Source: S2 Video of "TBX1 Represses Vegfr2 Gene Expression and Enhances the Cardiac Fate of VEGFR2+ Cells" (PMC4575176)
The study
The authors engineered a mouse ES cell line, mES-Tbx1TetOFF, carrying a Tbx1 cDNA at the Rosa26 locus that is switched on when tetracycline is removed. They differentiate the cells through embryoid bodies (hanging drops for 2 days, suspension for 3 days, then plating on gelatin at day 5) and test how added Tbx1 affects cardiac and endothelial differentiation.

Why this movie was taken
It is part of the basic description of the cell line. It shows differentiated cells with Tbx1 induced (-Tet); a companion movie shows cells kept in tetracycline (+Tet). It is a single greyscale view that appears to be transmitted light, with no fluorescent marker evident. The file has 96 frames of 696 by 520 pixels. The day of filming, the exact duration of induction for this culture, the frame interval and the scale are not stated, and no clock or scale bar is visible in the frames supplied.

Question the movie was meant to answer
When Tbx1 is induced, does any part of the differentiated culture show movement over time, and if so, where and with what pattern?

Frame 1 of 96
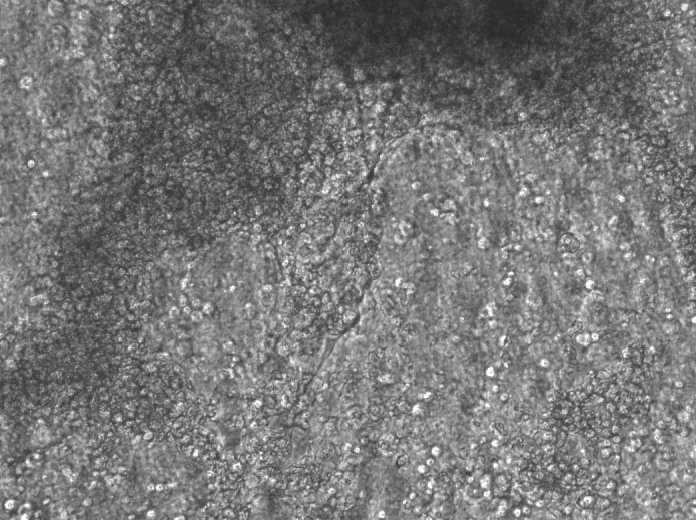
This is an outgrowth from a plated embryoid body, a mixed tissue in which mouse ES cells have been differentiating into several lineages, with Tbx1 switched on by tetracycline withdrawal. The cells are piled deepest in the mass at the upper edge, which blocks most of the transmitted light, and in a thick, granular band running down one side. Between these, they have spread into thinner sheets. A sharply edged strand of crowded cells borders the central sheet, perhaps a fold or a cord of aligned cells. The bright, round cells scattered on top are probably loosely attached or dying, which is common in such cultures.

In other embryoid bodies, some mesoderm becomes cardiomyocytes that fire spontaneously: calcium rises, sarcomeres shorten, and gap junctions spread the excitation so that a patch twitches together and tugs on passive neighbours. In the embryo, Tbx1 acts in pharyngeal and second heart field progenitors, where it supports proliferation and restrains their differentiation, so whether Tbx1-induced cultures still form contractile tissue is a real question.

Nothing here identifies a cardiomyocyte, since shape without a marker cannot, and one frame cannot show contraction. The test is whether a connected patch shifts and returns repeatedly, unlike slow crawling or drifting loose cells.

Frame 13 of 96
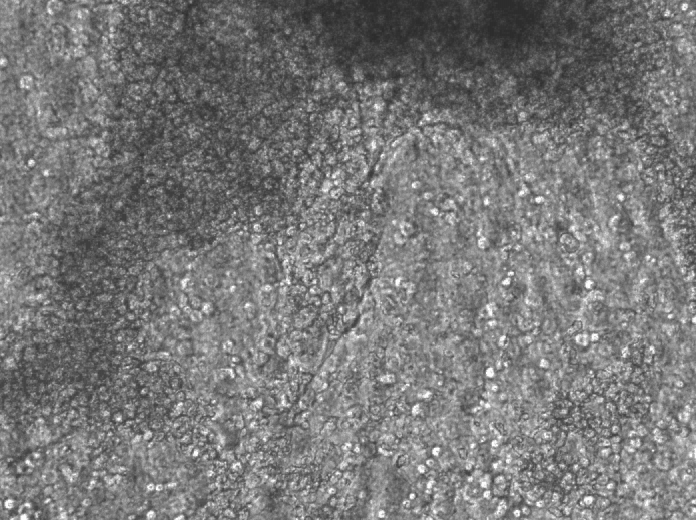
The crowded strand contracts once in this interval, at frame 7. Its upper half slides toward its own middle while its lower half moves the opposite way to meet it, so the strand shortens along its length by about 3%, with individual cells displaced by up to roughly half the width of a loose round cell. By frame 8 the strand has recovered. Frames 6 and 8 catch no comparable displacement, so the twitch rises and relaxes within less than two frame intervals, far too abruptly for crawling.

The pull reaches beyond the strand. The thin tissue toward the granular band moves toward the strand's middle, and the tissue past the band's outer end is drawn toward the strand, while the central sheet and the thick mass stay still. Neither stage movement nor focus drift would give opposed motion in one strip beside unmoving cells. Convergence on the middle suggests that the strand itself holds the shortening cells, with neighbours tugged passively or firing with it through coupled cells.

A fast, whole-patch twitch with elastic recoil fits cardiomyocytes activated together by a calcium rise, though no marker shows that identity. From frame 8 to 13 the strand only creeps slowly, without a second twitch, so this is one contraction and not yet a rhythm. With Tbx1 induced, this culture still contains contractile tissue.

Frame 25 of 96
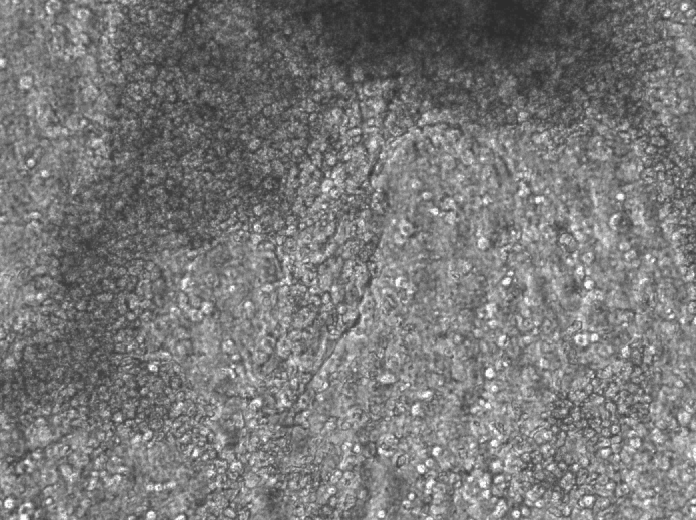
The strand contracts a second time, at frame 20, and has recovered by frame 21. Its two halves again converge on the middle, the adjoining thin tissue is again pulled in, and the tissue past the granular band's outer end again shifts toward the strand. The same strip moving in the same directions as at frame 7 is what a stable contractile patch would produce, and it makes a chance tug or a disturbance of the dish unlikely.

The shortening is smaller this time, about 1% of the strand's length against 3% before, and the moving region is narrower. Either the beat was weaker, or the exposure caught the tissue part-way through shortening or relaxing; one frame per twitch cannot separate these.

Between twitches the tissue changes only slowly. The dark crease from the strand toward the thick mass remains, and the arched border loses a little sharpness, a gradual change rather than a contraction at frame 25. The central sheet, with its loose cells and darker crowded cluster, does not move with the twitch, so it is a passive layer that the pull barely reaches.

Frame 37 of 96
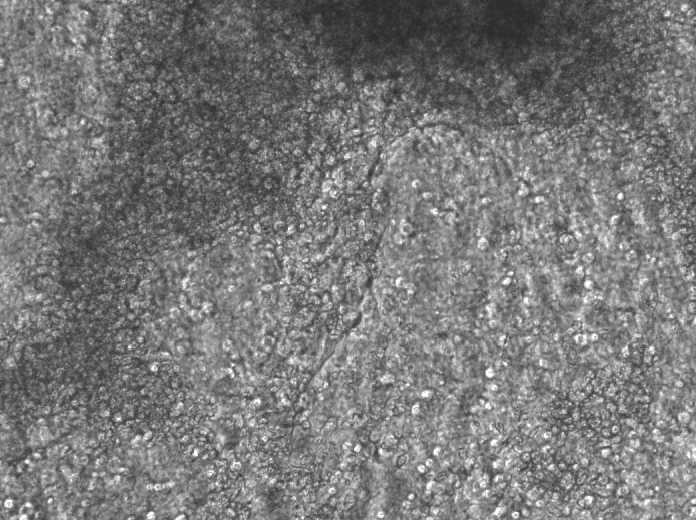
The strand stays at rest through this interval. No frame from 26 to 37 shows the opposed, inward movement of its two halves seen at frames 7 and 20, so contractions are infrequent, or they fall between exposures. If the tissue twitches briefly and each frame samples it at an arbitrary moment, most frames would catch it relaxed, and a run of quiet frames need not mean that it stopped beating.

What changes is slow. The crease toward the thick mass gradually weakens, and the thin sheet toward the granular band creeps by a small fraction of a cell width. These shifts build up frame by frame without reversing, as expected from spreading, settling or gentle remodelling of an outgrowth, or from slow focus drift, and not from sarcomere shortening. They set the relaxed arrangement against which a contraction has to be recognised.

The central sheet keeps its loose cells and crowded cluster in place, with only slight changes in sharpness.

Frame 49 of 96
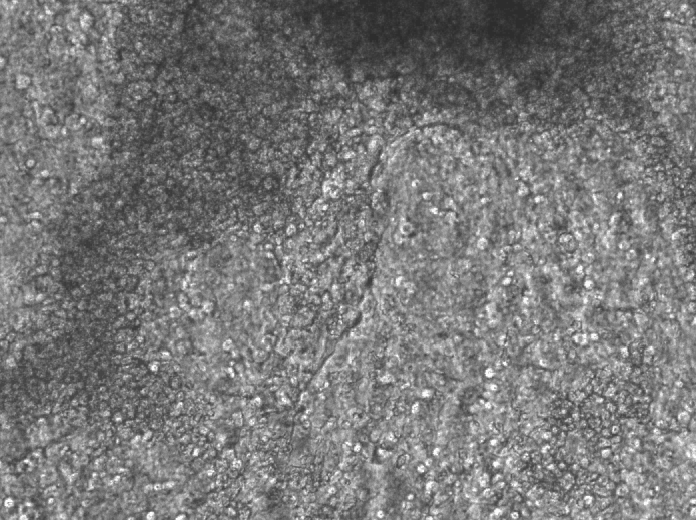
The strand shows no full contraction here. At frames 38 and 46 its cells may shift very slightly along the same inward pattern as the earlier twitches, by only a few percent of the movement at frame 7. If real, these are probably exposures that caught the first or last moments of a twitch, but they are too close to the limit of detection to count as beats.

A slower change dominates. The lower end of the strand and the thin sheet between it and the granular band shift gradually, by up to a small part of a cell width, and cell outlines there rearrange step by step. The change at frame 49 is the accumulated result of this creep and does not reverse. The crease toward the thick mass continues to fade, and by now is hard to see. Cells in an outgrowth spread and rearrange at this kind of pace, and a small change in focus could add to the altered texture.

The central sheet stays largely in place. Two separate processes are therefore at work in the same tissue: rare, fast, reversible shortening of the strand, and slow, one-way rearrangement around its lower end.

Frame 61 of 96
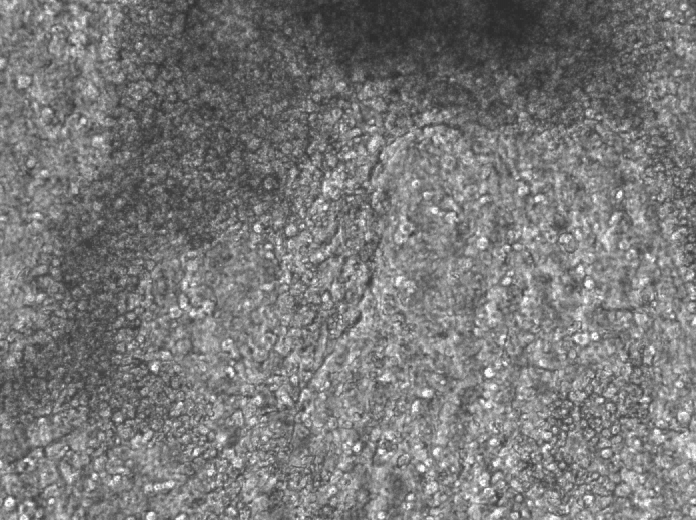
The strand contracts again at frame 57 and has relaxed by frame 58. Its upper and lower halves once more move toward the middle, and the tissue past the granular band's outer end once more shifts toward the strand, but the shortening is only about half a percent. The long gap since frame 20 shows that the patch was not lost during the quiet frames. It keeps the same location and direction of pull, which argues for one persistent group of coupled contractile cells.

The movement is smaller than at frames 7 and 20. The tissue may be contracting more weakly, or this exposure may again have caught only part of a twitch.

Around the strand's lower end, the slow rearrangement continues and is quickest about now. The sharp notch in the thin sheet is clear through frame 53 and then softens over several frames, before and after the twitch, without springing back. That gradual loss fits cells spreading or a small change in height or focus, and is separate from the contraction. The central sheet does not take part in the twitch.

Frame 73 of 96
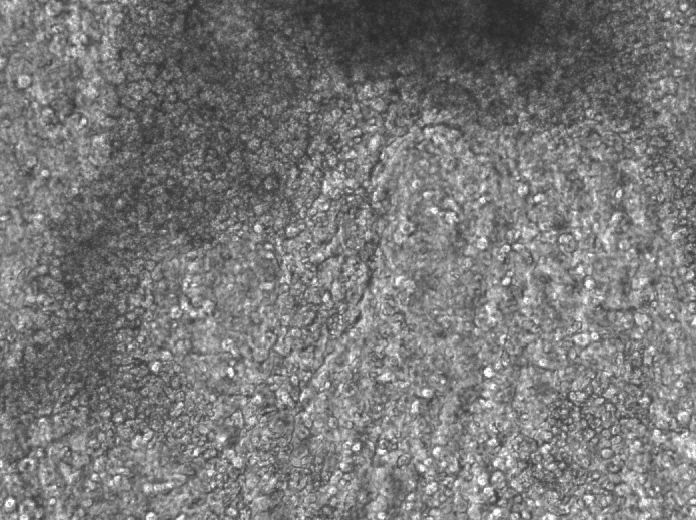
The strand contracts at frame 64, only seven frames after the previous twitch, and is back by frame 65. The upper and lower halves converge on the middle by almost exactly the same amounts as at frame 57, and the thin tissue past the granular band's outer end is again drawn toward the strand. A faint shift of the same form at frame 66 could be the tail of another twitch, but it is too small to count.

Four clear contractions at frames 7, 20, 57 and 64 establish that the activity recurs. The gaps of 13, 37 and 7 frames look irregular, but if the interval between frames is longer than the beat, even a steady rhythm would be caught at irregular frames. The pattern therefore shows repeated pulsing without giving a rate.

Outside that twitch the tissue changes little. The arched border keeps its place, the long crease near the outer end of the granular band remains visible, and the central sheet's loose cells and crowded cluster stay put.

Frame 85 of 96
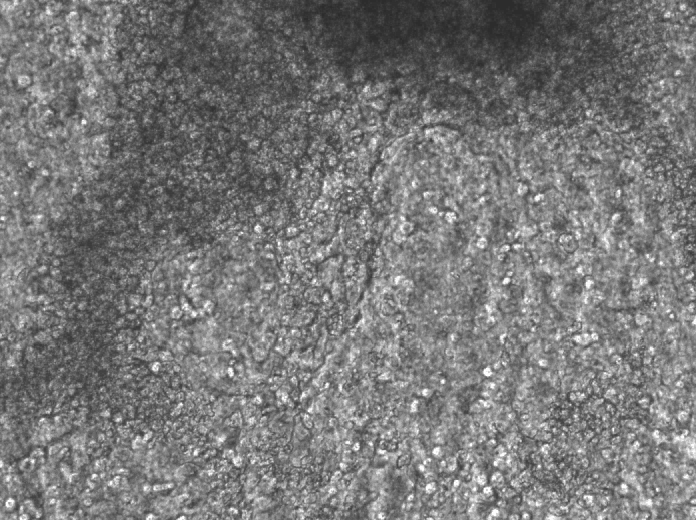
The strand contracts at frame 77 and has recovered by frame 78. The movement is the smallest of the clear twitches, about a fifth of the displacement at frame 7, but it again runs inward along the strand, and the tissue past the granular band's outer end again shifts slightly toward it. The moving strip has also narrowed. Across the five twitches the shortening has gone from about 3% to 1%, then half a percent twice, and now about 0.3%. This could mean that the patch is weakening, through fatigue, loss of coupling or the conditions of filming, but with one exposure per twitch it could also reflect chance in which part of each twitch was caught.

The slow changes are separate. The crease near the outer end of the granular band stays visible but gradually loses contrast, and cell outlines around the strand's lower end continue to alter without returning to an earlier arrangement. Parts of the central sheet now creep a little toward the strand over many frames, with softening outlines that slight lifting or focus drift could also produce. None of this has the abrupt recoil of the contractions.

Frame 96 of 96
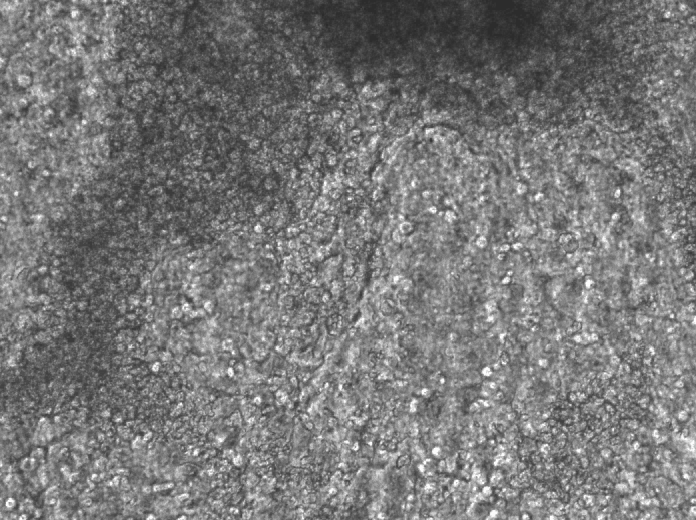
The strand makes no clear contraction in these last frames. Its halves do not converge as they did at frames 7, 20, 57, 64 and 77, so the patch is either at rest, beating between exposures, or too weak to detect.

The main change is slow. The central sheet next to the strand creeps toward it by a small fraction of a cell width, carrying some of its loose cells, so this layer is not rigidly anchored even though it ignores the twitches. The pace suggests collective crawling or slow tension in the outgrowth, although a change in height or focus could contribute, since outlines in the sheet also change sharpness. The crease near the outer end of the granular band fades further, and the strand's lower border stands out as a darker line. These shifts continue earlier trends and do not swing the tissue back to how it looked at frame 73.

Overall, this Tbx1-induced culture contains a localised patch of contractile tissue, centred on the strand, that twitches repeatedly and recoils elastically. Cardiomyocytes are the likely source because such patches form and beat spontaneously in plated embryoid bodies, but their identity, their beat rate and any effect of Tbx1 are not shown here.

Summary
This outgrowth of a plated embryoid body contains a localised contractile patch, centred on the crowded strand between the central sheet and the granular band. The strand twitches clearly at frames 7, 20, 57, 64 and 77. Each time its upper and lower halves converge on its middle, the thin tissue toward the granular band and past the band's outer end is drawn toward the strand, and everything is back within a frame. Shortening along the strand falls from about 3% at frame 7 to 1%, then half a percent twice, then about 0.3%. The central sheet and thick mass do not join in. This fits coupled cardiomyocytes shortening together on a calcium rise, with passive neighbours tugged and recoiling.

A second process is slow and mostly one-way. The crease toward the thick mass fades by about frame 49, the thin sheet at the strand's lower end rearranges, mainly around frames 40 to 60, the crease near the granular band's outer end loses contrast toward frame 96, and the central sheet creeps slightly toward the strand late on. Spreading, settling or focus drift could explain these; they are not beats.

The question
Yes. With Tbx1 induced, part of the culture pulses: the strand and the thin tissue joined to it, in five clear, brief, fully reversible twitches with the same location and direction. Opposed motion within one strip beside still cells rules out stage movement and makes focus drift an unlikely cause. The gaps are 13, 37, 7 and 13 frames, but each twitch occupies one frame and the frame interval is unknown, so a regular beat could be sampled irregularly and no rate can be given. The companion +Tet movie also pulses, in a broad zone on one side of its field, and is caught displaced in about a dozen of its 96 frames. Contractile tissue therefore forms with and without induction. One field of each cannot show whether Tbx1 changes the frequency, strength or extent of beating, and cardiac identity is not marked.

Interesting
1. The strand shortens toward its own middle, so the active cells probably lie within it and not only beneath it or in the mass. The tissue past the granular band moves in the same frames, either pulled passively or firing through gap junctions. Confidence is high for the pattern, moderate for its source. Fast calcium imaging with troponin T staining would tell active from passive tissue.

2. The five twitches become smaller in order, except for two equal ones. The patch may weaken during filming, or the exposures may catch different phases. Confidence is low. Recording at tens of frames per second at the start and end of the same period would decide, and would give the true rate.

3. The tissue is strongly shortened in about 5% of frames. If the frames sample it at arbitrary moments, that estimates the share of time spent contracted, so it rests far longer than it contracts. Confidence is moderate to low, because five events are few. Matched fast recordings of many +Tet and -Tet colonies would test whether Tbx1, known to restrain Mef2c and cardiomyocyte differentiation (PMC6176997), lowers it.

